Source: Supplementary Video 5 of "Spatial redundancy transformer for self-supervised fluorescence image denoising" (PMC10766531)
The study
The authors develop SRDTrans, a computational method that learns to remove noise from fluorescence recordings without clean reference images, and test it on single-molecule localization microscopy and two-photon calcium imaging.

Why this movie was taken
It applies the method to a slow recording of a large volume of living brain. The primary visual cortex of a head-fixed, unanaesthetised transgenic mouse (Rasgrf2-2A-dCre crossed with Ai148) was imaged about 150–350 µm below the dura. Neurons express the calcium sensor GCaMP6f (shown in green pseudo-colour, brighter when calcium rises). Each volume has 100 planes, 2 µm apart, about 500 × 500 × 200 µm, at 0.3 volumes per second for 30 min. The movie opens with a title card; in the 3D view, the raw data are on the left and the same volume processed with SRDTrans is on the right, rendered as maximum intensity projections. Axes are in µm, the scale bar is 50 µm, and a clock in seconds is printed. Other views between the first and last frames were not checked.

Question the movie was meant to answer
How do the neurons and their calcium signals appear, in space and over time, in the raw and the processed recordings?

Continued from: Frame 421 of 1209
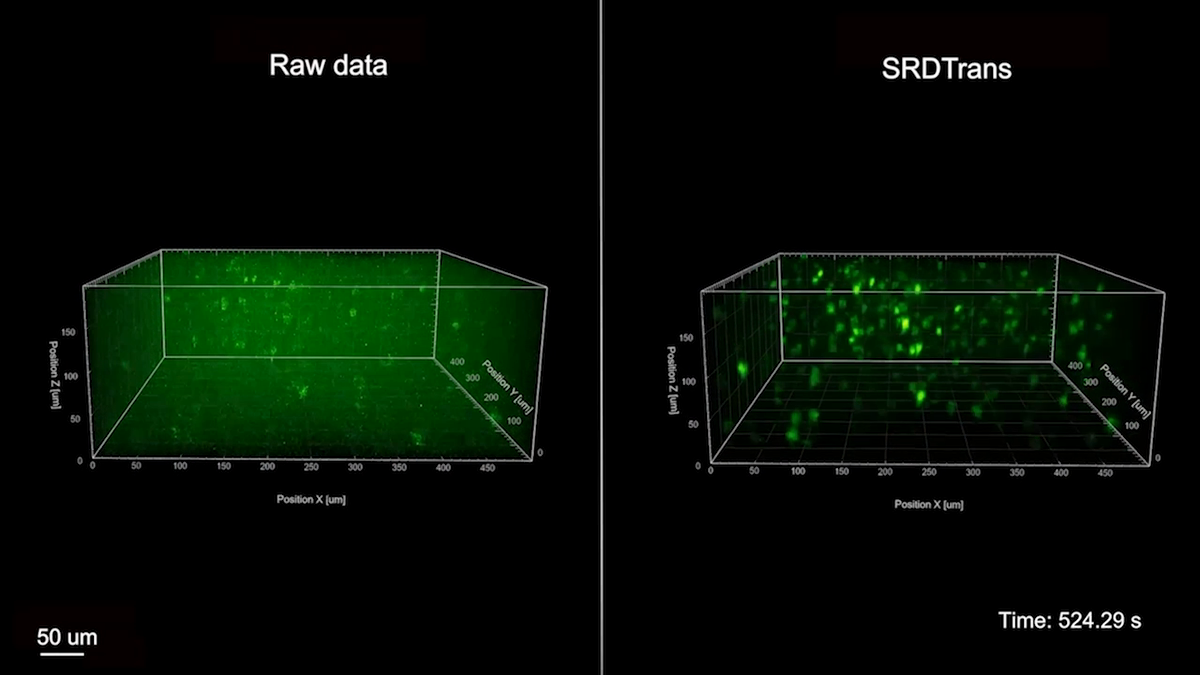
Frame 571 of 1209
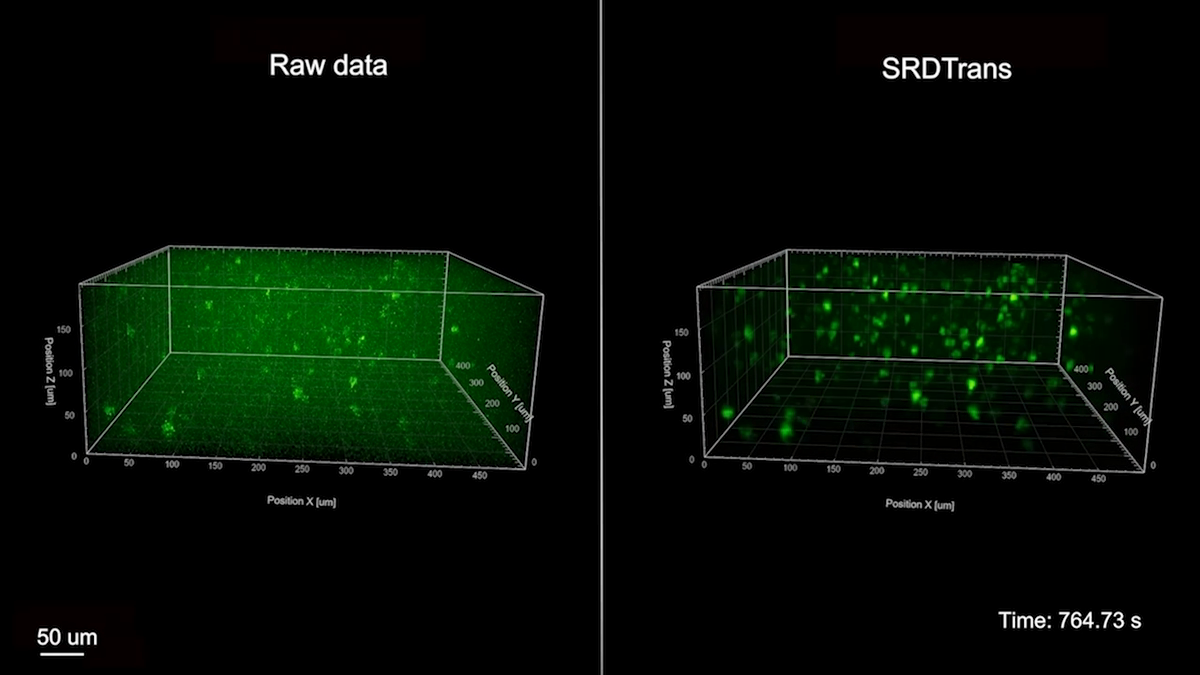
The layer 2/3 population stays in a lull from about 534 to 568 s, then recruits unevenly. More cells are active from 588 s and still more by 631 s, but activity collapses at 638 s to one of the quietest volumes so far and, 10 s later, is broad across the tissue. It then waxes and wanes, with further broad episodes near 671, 721 and 748 s, before thinning by 764.73 s. Raw data follow these swings, including the abrupt collapse and rebound. So fast a reversal fits shared drive being withdrawn and restored better than a steady climb in excitability. Such strong recruitment this late argues against bleaching as the main cause of the lulls.

As the majority fades, leadership shifts to a high-X, high-Y group and a low-Y soma near X 300 µm, probably the one that was active in the lull after 500 s, which supports its having different input. The low-Y soma near X 250 µm leads even at 564.36 s, suggesting frequent firing. The low-X, low-Y cluster is faint then but bright in the processed view at about 568 s. The raw view shows it slightly sooner because it runs about one volume ahead here.

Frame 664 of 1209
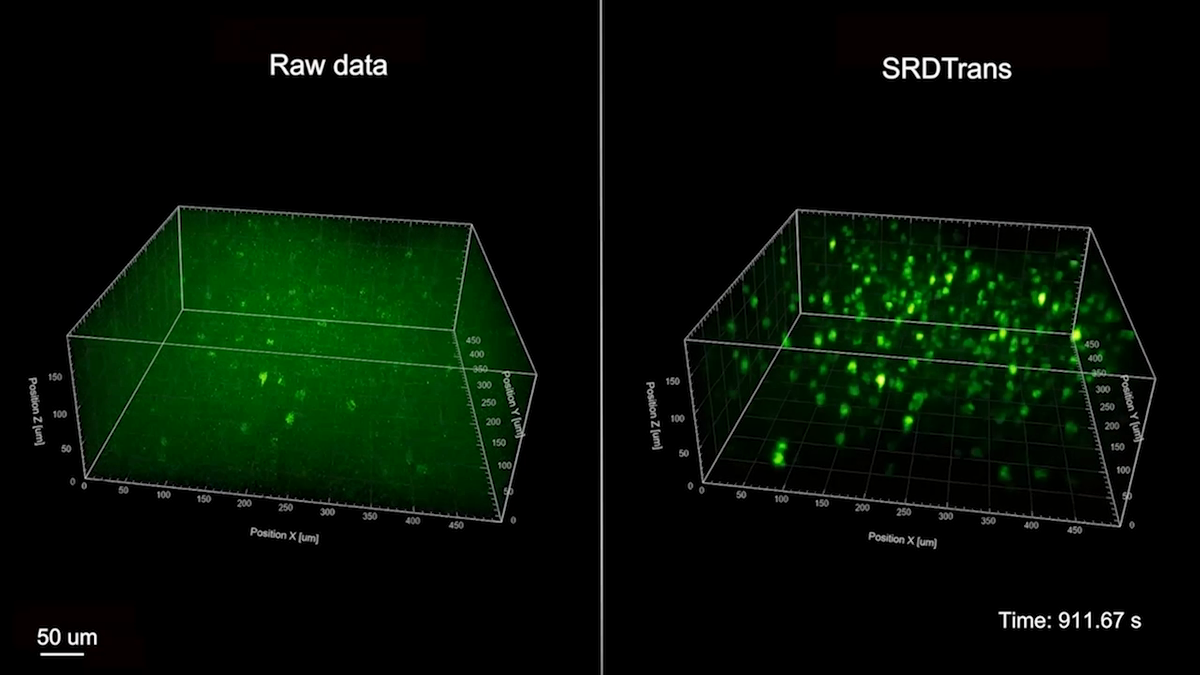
The layer 2/3 population fires in several short recruitments separated by lulls. The thinning at 764.73 s deepens to about 775 s before active somata surge at 781–788 s, mostly at low to middle X. Activity is low at 811–815 s, flickers at 822 s and reaches a deep lull at 832–835 s. A new recruitment peaks at 858 s, but by 868–872 s the tissue is quieter than before. Another brief burst comes at 882 s, followed by a lull until about 905 s and broad activity at 911.67 s. Each rise takes only a few volumes, so shared drive, perhaps arousal or visual input, comes in pulses rather than one climb.

The surge at 911.67 s reaches farther into high X, so different subsets are probably engaged each time. Raw data contain the same episodes, but from about 838 s their view lags by one or two volumes, so at 911.67 s it still shows the preceding, sparser state.

The low-X, low-Y cluster outlasts most cells at 811.48 s, fades by 834.86 s and then recovers. The low-Y soma near X 250 µm is faint at 811–815 s and in both deep lulls but a leader at 864.91 s, fitting repeated calcium loading rather than fixed brightness.

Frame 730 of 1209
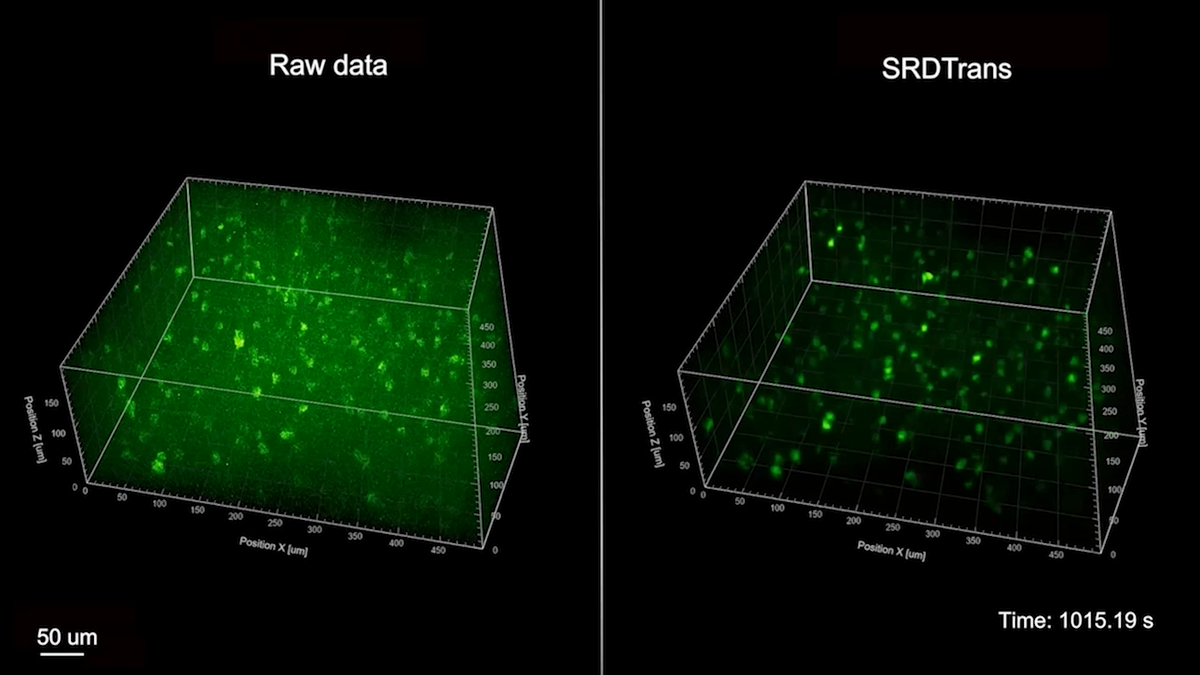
The layer 2/3 population goes through two major recruitments. Broad firing at 915 s dips at 925 s and returns fuller at 935 s, the widest of this interval, staying high to 945 s. Activity then thins, with a partial return at 955 s, to a lull at about 980 s. It re-fires by 995.15 s and is broad again at 1005–1012 s, before many somata dim in a single volume step to 1015.19 s. Shared drive probably wanes and returns within tens of seconds, and its loss lets pumps and exchangers clear GCaMP6f's calcium quickly.

A mid-Y soma near X 150 µm leads at 961.76 s, weakens in the lull and leads again at 995.15 and 1005 s, fitting two episodes of calcium loading. The low-X, low-Y cluster stays bright into the lull, so its firing partly outlasts the majority's.

At 1015.19 s the raw view shows many bright somata while the processed view is sparse. The bright raw cells, including the mid-Y leader, have the same arrangement as the processed cells at 1005 s. The raw view is therefore running about 10 s late, and the mismatch does not mean that denoising erased active cells.

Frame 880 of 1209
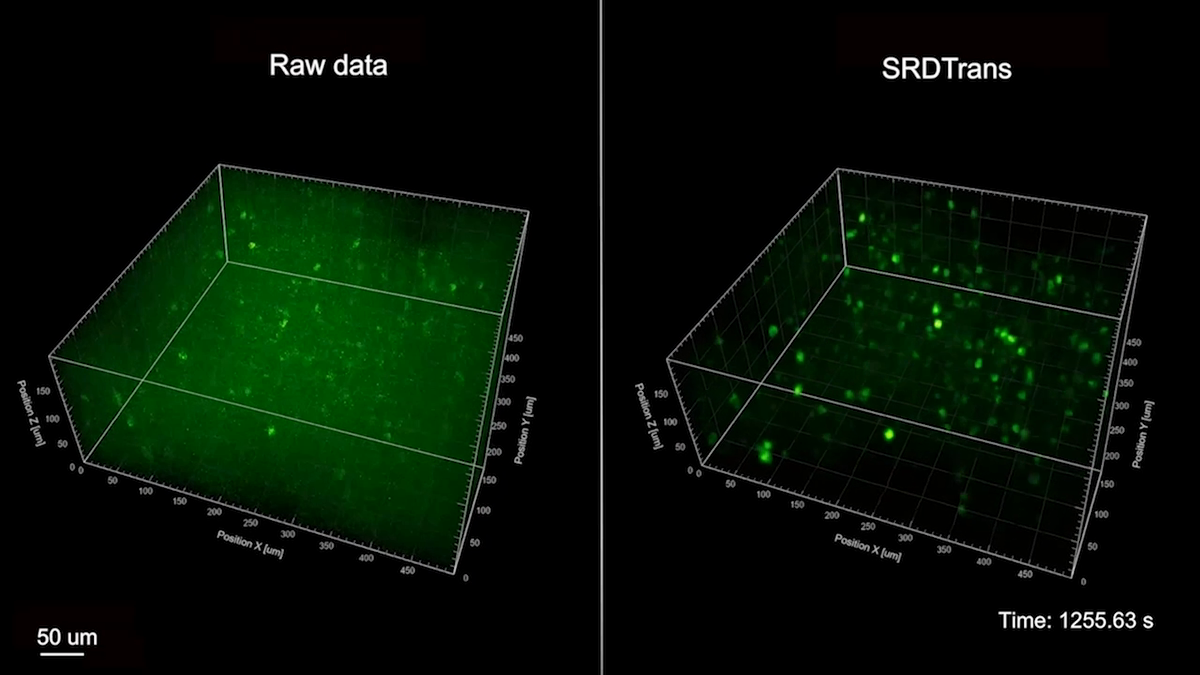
The layer 2/3 population builds to its widest recruitment yet, after several smaller ones. Activity is broad near 1029 s, partial at 1055.26 and 1072 s, and sparse from 1092 to 1102 s. Many cells load GCaMP6f between 1135.41 and 1139 s and stay active to about 1162 s. After a dip at 1172.14 s, somata light up across most of the sampled tissue at 1189–1196 s. This is gone by 1206 s, and a deep lull follows at 1229–1236 s. By 1255.63 s a subset has reloaded, led by a mid-X pair and a high-X group. Shared drive probably returns while local input selects the cells.

Two low-Y neighbours show that selection. The soma near X 250 µm dominates at 1095.33 s, yields to the one near X 300 µm at 1135.41 s, then leads again at 1172.14 and 1255.63 s, when its neighbour is faint. Differing tuning or local input could explain this. The X 250 µm soma itself nearly fades in the deep lull, so it is not uniformly bright.

Raw data show these recruitments one to three volumes late. That delay explains why raw looks quiet at 1135.41 s and still holds bright somata when the processed view has dimmed at 1215.55 s.

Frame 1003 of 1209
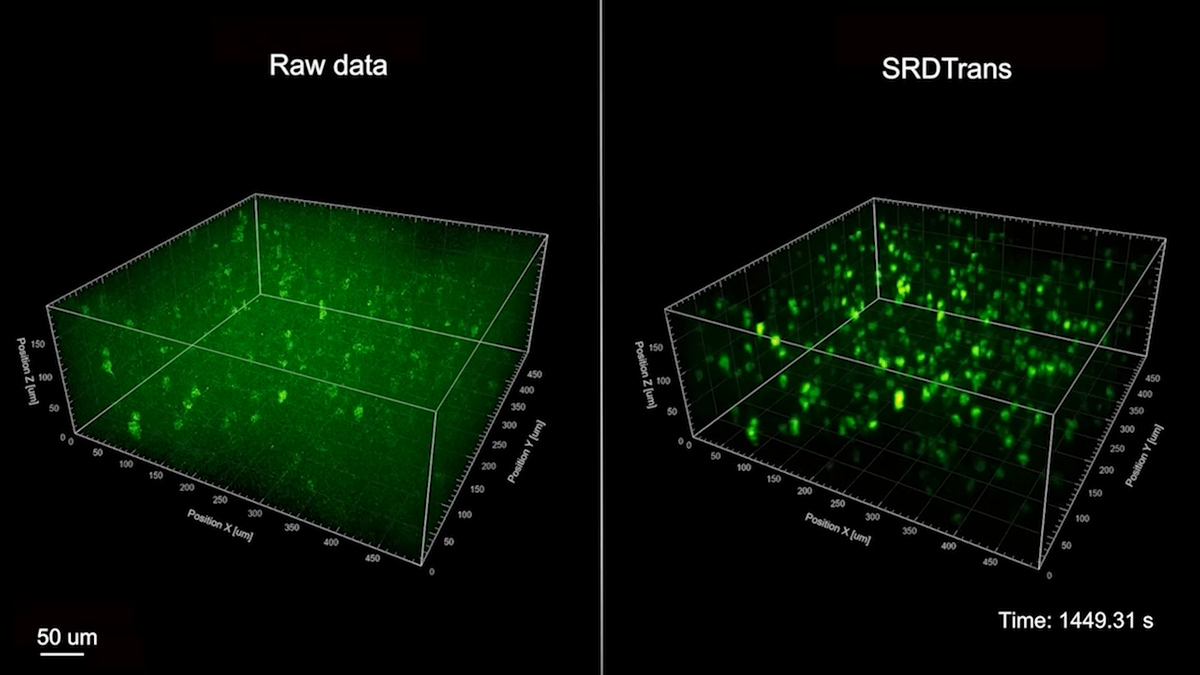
The layer 2/3 population alternates between brief recruitments and lulls, then enters a longer active period. Cells fire broadly but briefly near 1262 and 1296 s, with low calcium in most somata at 1286–1289 s and again at 1306 s. A subset is active from 1316 to 1339 s, and activity is low from 1346 to 1369 s. Many cells then load GCaMP6f within about 15 s, reaching broad recruitment by 1386 s. After a dip at 1396 s, recruitment stays high to 1449.31 s with similar peaks at 1429 and 1449 s. Leadership passes to different somata along the way, so shared drive probably persists while local input picks the strongest responders. Raw data show both the partial episode and the final recruitment, one to three volumes late. Such strong signals after 24 minutes argue against bleaching or failing cells.

The low-Y soma near X 250 µm leads at 1289.02 and 1349.13 s, although it dims near 1310 s, so it often fires when most cells do not. Its neighbour near X 300 µm is bright alongside it at 1322.42 s, so the earlier alternation was not mutual exclusion; their inputs probably overlap. The low-X, low-Y cluster is weak at 1289.02 s but bright at 1349.13 s, reloading independently of the majority.

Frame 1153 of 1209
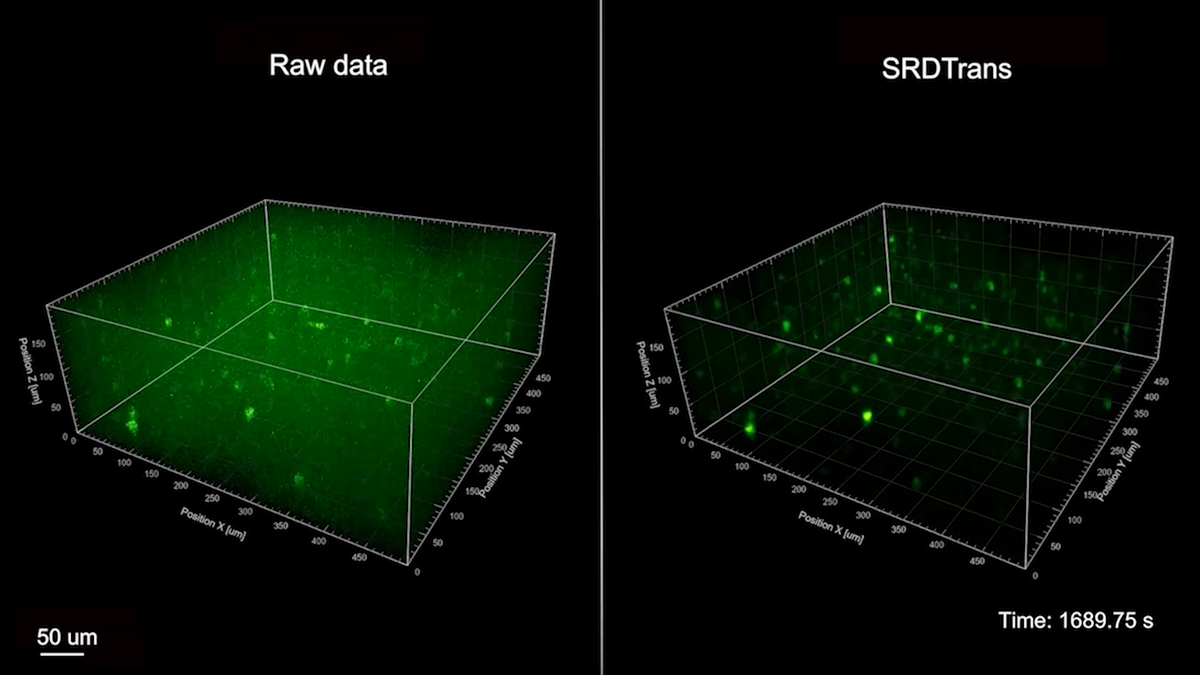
The layer 2/3 population fires in repeated broad episodes that become shorter before a lull at 1689.75 s. Activity first thins from 1459 to 1479 s, then peaks at 1486 s, the fullest volume of this interval, and stays moderate to broad until about 1546 s. It falls at 1570 s, returns from 1583 to 1606.27 s and nearly vanishes by 1630 s. Two further recruitments, near 1640 and 1663 s, are each followed by another lull. Raw data contain the same episodes one to three volumes late: the many bright raw somata at 1569.53 s match the processed cells 10 s earlier, so that lull is real. Shared drive probably comes in bouts, with pumps clearing calcium between them. Bleaching is an unlikely main cause, since strong signals keep returning.

The low-Y soma near X 250 µm stays bright through most of this, including 1569.53 and 1689.75 s, but dims near 1630 and 1655 s. A cell almost touching it brightens mainly during the broad episodes, near 1530–1546 and 1603–1610 s. One probably has frequent input or firing of its own while the other follows the shared drive, so adjacency does not dictate activity. The low-X, low-Y cluster also outlasts the majority.

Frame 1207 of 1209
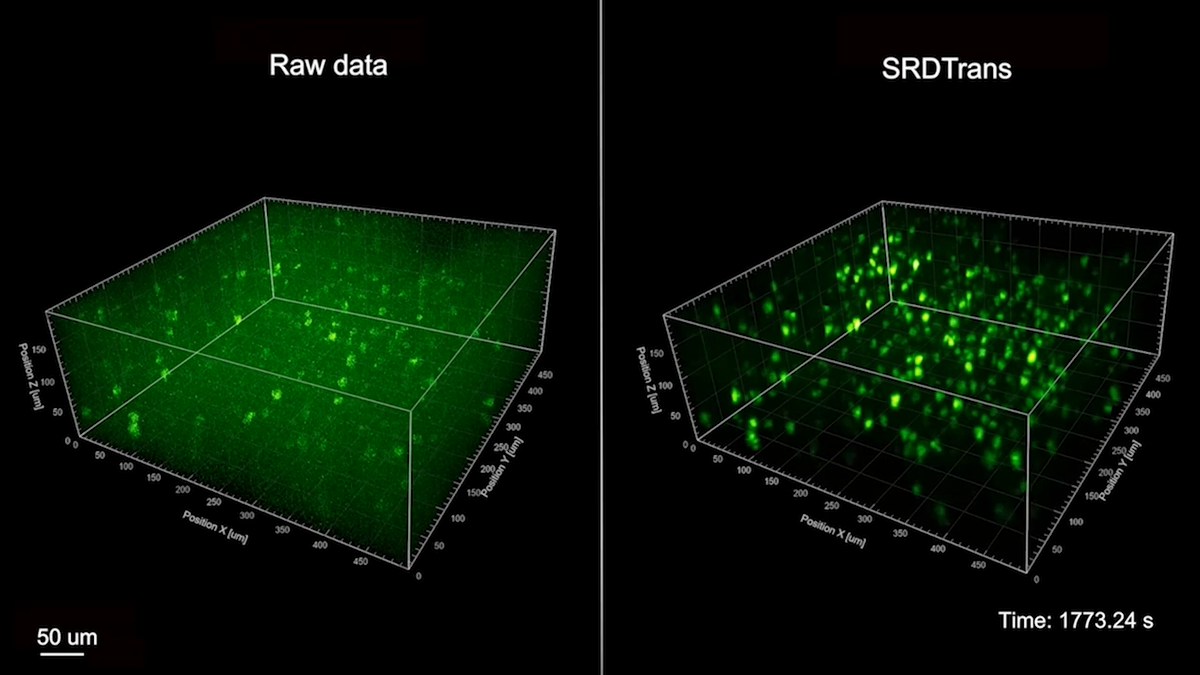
The layer 2/3 population climbs from near silence into one of its broadest recruitments. After a brief flicker at 1696 s, so few cells hold high calcium at 1706 s that it is the emptiest volume of the recording. The number of active somata then rises step by step, through 1716.47 and 1729.83 s, to a broad state at 1737 s. It dips and recovers, with further peaks at 1753 and 1773.24 s. Here shared excitability really does build over about 30 s, probably through arousal or visual input, unlike the many recruitments that appeared within 10 s. Raw data show the same climb one to three volumes later. Strong signals after 29 minutes again argue against bleaching as the cause of lulls.

Local input probably still selects the leaders: mid-X cells dominate at 1729.83 s, a low-X, high-Y group brightens by 1746.52 s and stays strong, and mid-X cells are prominent again at 1773.24 s. The low-Y soma near X 250 µm fades with the rest at 1706–1710 s but is among the first to reload, by 1716.47 s; a nearby cell outshines it at the end. The low-X, low-Y cluster weakens at 1703.11 and 1746.52 s and recovers after each, so it does not simply track the majority.

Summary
Layer 2/3 pyramidal neurons of visual cortex combine local and long-range input. Firing admits calcium, which brightens GCaMP6f until pumps and exchangers clear it. After the title card, individual somata changed independently between 20.04 and 23.38 s, and different cells kept taking the lead. The population also fired together in repeated broad recruitments (for example about 97, 234, 344, 478, 648, 935, 1005, 1189–1196, 1486 and 1737–1773 s), separated by lulls (about 152, 411, 534–568, 638, 870, 1232, 1630 and 1706 s). Most prominent recruitments lasted only about 10–20 s and many appeared within 10 s; a few periods stayed active for a minute, and the last one built stepwise over about 30 s. No regular rhythm is evident. Shared drive such as arousal or visual input could explain the swings, with local input selecting the responding cells, but neither was recorded. Strong late signals argue against bleaching as the main cause of lulls. The apparent disagreements at 1015.19, 1215.55 and 1569.53 s arise because the raw view runs one to three volumes (about 3–10 s) late in the second half.

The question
The movie answers it largely. Spatially, raw somata, some ring- or crescent-shaped, sit in haze, whereas processed somata are compact and separate on a dark background (frames 106, 355 and 1207). Over time, single somata brighten, fade and brighten again in both views (frames 106–112), showing cell-specific calcium changes. The population swings are also present in both: once the display delay is allowed for, the numbers of bright somata in the two views rise and fall together (correlation about 0.89, against 0.56 without it in the second half). Raw frame 730, for instance, shows the cells that the processed view shows at frame 724. Absolute timing is uncertain by that delay. Without a cleaner reference, the accuracy of denoising cannot be judged, and at 3.3 s per volume spikes and their order are unresolved.

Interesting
1. Many cells brighten together for roughly 10–20 s, then fall nearly silent. Arousal, running or visual input could drive this; in other work, running modulated more V1 excitatory cells during visual stimulation (47%) than in darkness (28%) [PMC5030095]. Confidence that the swings are real is high, but the cause is unknown. Record pupil, running and the visual stimulus with raw fluorescence traces.

2. A low-Y soma near X 250 µm stays bright in many lulls (564.36, 1289.02 and 1689.75 s), and its brightness is essentially unrelated to how many other cells are active. Yet it nearly fades in some of the deepest lulls (about 835, 872, 1236 and 1706 s), so it is not fixed in brightness. It may be weakly coupled to the population or fire often on its own input. Confidence is moderate, since the display saturates its peaks. Map its tuning and correlate its unsaturated trace with the population's.

3. The raw volume has a persistent dark patch near the high-Y edge, toward high X, and the processed view shows a gap without bright somata in the same place. A surface vessel may be absorbing light, making cells beneath it look silent; locally low sensor expression or a region with few cells is an alternative. Confidence is low. Label the vessels with an injected dye and compare its fluorescence beneath and beside the patch.

